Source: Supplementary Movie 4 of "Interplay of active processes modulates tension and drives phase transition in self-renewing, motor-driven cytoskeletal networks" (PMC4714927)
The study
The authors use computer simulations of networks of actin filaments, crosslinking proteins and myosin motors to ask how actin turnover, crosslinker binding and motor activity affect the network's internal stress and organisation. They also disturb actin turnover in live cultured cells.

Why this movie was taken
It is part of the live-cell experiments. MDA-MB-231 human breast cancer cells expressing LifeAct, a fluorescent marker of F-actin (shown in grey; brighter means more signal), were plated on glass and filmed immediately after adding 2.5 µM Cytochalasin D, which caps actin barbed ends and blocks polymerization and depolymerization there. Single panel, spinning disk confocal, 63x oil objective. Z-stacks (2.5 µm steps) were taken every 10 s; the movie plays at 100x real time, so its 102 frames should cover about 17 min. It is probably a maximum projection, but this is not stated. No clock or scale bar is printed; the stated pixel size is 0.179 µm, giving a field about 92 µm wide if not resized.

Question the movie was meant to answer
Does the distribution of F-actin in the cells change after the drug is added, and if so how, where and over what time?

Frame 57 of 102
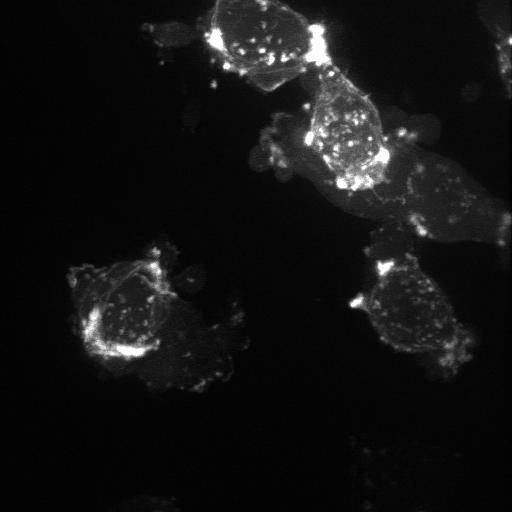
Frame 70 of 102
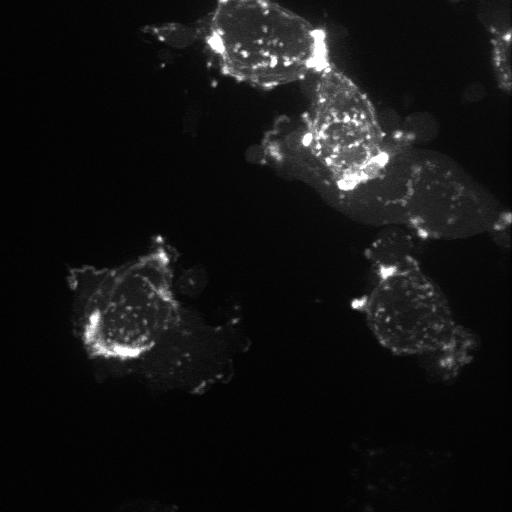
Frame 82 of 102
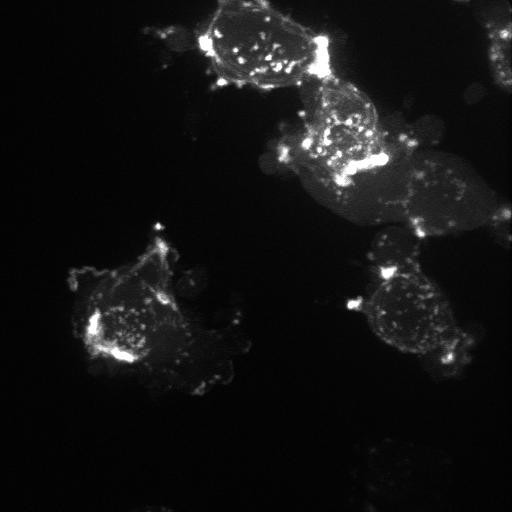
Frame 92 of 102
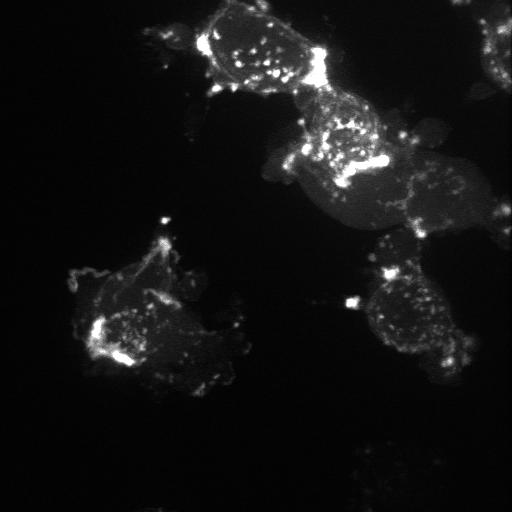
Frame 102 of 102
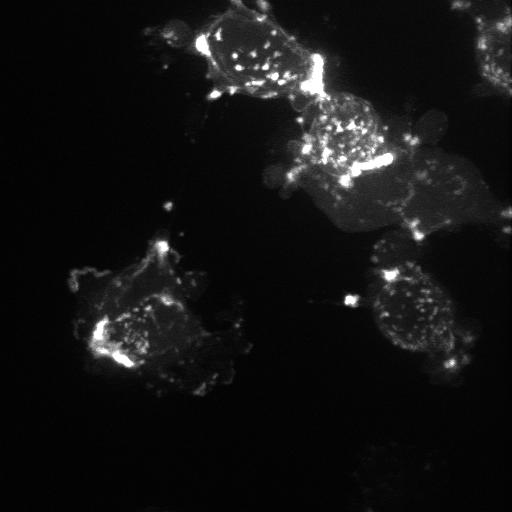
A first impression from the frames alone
An F-actin spot separates from the wedge cell's tip and keeps moving outward along the axis of the torn tail. Seen: a compact spot sits just beyond the tip by about frame 67 and moves outward, by roughly 5 µm between frames 78 and 102 if the field is not resized. The tip itself stops late, so the gap widens. Its path points roughly back along the old tail. Inference: with barbed ends capped, growth is unlikely to push it. A dim residual fibre or membrane tether still fixed to the glass or to the upper cell may be shortening and winning as the spot's link to the cell weakens. This would mean that material outside the body still generates or stores tension about 15 min after treatment. A particle drifting in the medium is possible, but the directed path fits it less well.

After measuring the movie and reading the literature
One actin clump leaves a drug-treated cell's tip
About a quarter of an hour after a drug blocked actin growth, one bright actin clump came off a shrunken cell's tip and moved outward beside a faint thread that leads to the stuck remains of the cell's torn tail; what moved it is not known.

What could not be tested comes first: no membrane marker, myosin marker, laser cut or untreated movie exists here, so the force that moves the clump is unknown. The claim below rests on one event in one cell.

The wedge cell snaps its tail early and leaves a dim fragment stuck near the upper cell. Later its blunt tip lengthens again toward that fragment. A compact F-actin clump sits at the end of the tip by about frame 58. It moves 4.5 um outward between frames 78 and 102, or 4.8 um after correction by shed material on the glass, which drifts the other way. The first reader's distance is right.

Most of the earlier travel is shared: until frame 86 tip and clump advance together. Both nearly pause. From frame 95 the clump goes on while the tip edge stands still, and the gap grows from 3.8 to 6.4 um. One step, frame 97 to 98, coincides with a field-wide image change. Leaving it out, the solo speed is 2.1 and then 1.7 um/min, only a little above the shared phase, so I no longer argue from a speed-up.

The thread that the first reader asked for is there late in the movie. Along a line from the old tail fragment, the brightness excess beats all 25 decoy angles in each of three windows from frame 83 on, and the clump's heading matches the line within about 5 degrees. It is not detected in frames 74 to 81, though the clump already moves then; it is near the codec limit. The line passes beside the clump, and a weak, codec-suspect trace behind it hints at sliding on a continuous tube rather than a shortening cable. A dim dome between tip and clump may have pushed at first.

Not every outside spot does this. Of seven with usable late tracks, three on the tail fragment stay put and two move only slightly. An earlier clump on the fragment moved 10 um, but toward the upper cell. In the washout movie two bodies travelled about 15 um along threads, one toward a cell; the drug was gone, so the capped condition is not repeated.

The source paper plots brightness in fixed boxes and shows stills; I found no mention of travel. Puncta and swellings that move along retraction fibres are published (PMC9950420). What remains new is one drug-induced F-actin clump doing so outward: a modest new case of a known kind.

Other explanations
(1) Drift: rejected for the whole track, fixed material moves the other way; may add about 1 px at 97-98. 0.02. (2) Free debris: unlikely; it grows out of the tip, heading matches the thread, pauses. 0.03. (3) Carriage by the re-elongating cell: explains 58-86, most of the distance; not 95-102, when the tip edge is still. (4) Bleb or dome pushing: a dim dome appears between tip and spot in 96-102; a dark gap of 7-8 grey levels remains at 100-102. Could give the initial kick. 0.2. (5) Membrane pearl sliding on a continuous tube: not excluded, about equal to a shortening thread. (6) Myosin II or minus-end loss inside the thread: untestable with LifeAct only. (7) Barbed-end growth: disfavoured by known drug action, not tested.

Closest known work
Nearest paper opened: PMC9950420 (passages). Same: in living cells small puncta 'could move along the retraction fibers and coalesce', and tension-induced swellings 'were able to move along the tube'. Differs: membrane dye and tetraspanin, no actin drug, no F-actin clump parting from a cell tip. Left as new: only that a drug-induced F-actin clump does so, outward, in one event. PMC13578904 (opened): actin in axon nanotubes contracts without myosin II and localised actin peaks drift toward the base; abolished by Latrunculin; differs in direction, cell type and need for turnover. PMC7693753 (opened): cleavage of filopodial tips into actin-rich vesicles while the filopodium retracts; no outward travel in the passages read. PMC6334941 (abstract only): theory of solid bodies in membrane tethers. PMC4714927 (source, opened): clusters, no travel. Pearling after actin disruption is recalled from memory and is only a lead.

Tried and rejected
Whole-field phase correlation as drift (moving cells confound it). Lower-right faint cell as fiducial (unstable). Tip maximum tracking fails at frame 102, replaced by tip edge. Early thread detection: not detected at 45-52 or 74-81. My first claim that the clump speeds up after parting: weakened by the split in a check. Second right-cell spot and a spot near the upper cell: trackers jumped to neighbours, not used. Automatic tracks of Movie 5 bodies lost them, redone from waypoints. Small spot as thread marker: lies about 10 px aside. A tail-remnant clump moved 10 um in frames 24-48, but toward the upper cell, so it supports thread-borne motion and not a common outward direction. Movies 1-3 are simulations, not opened.

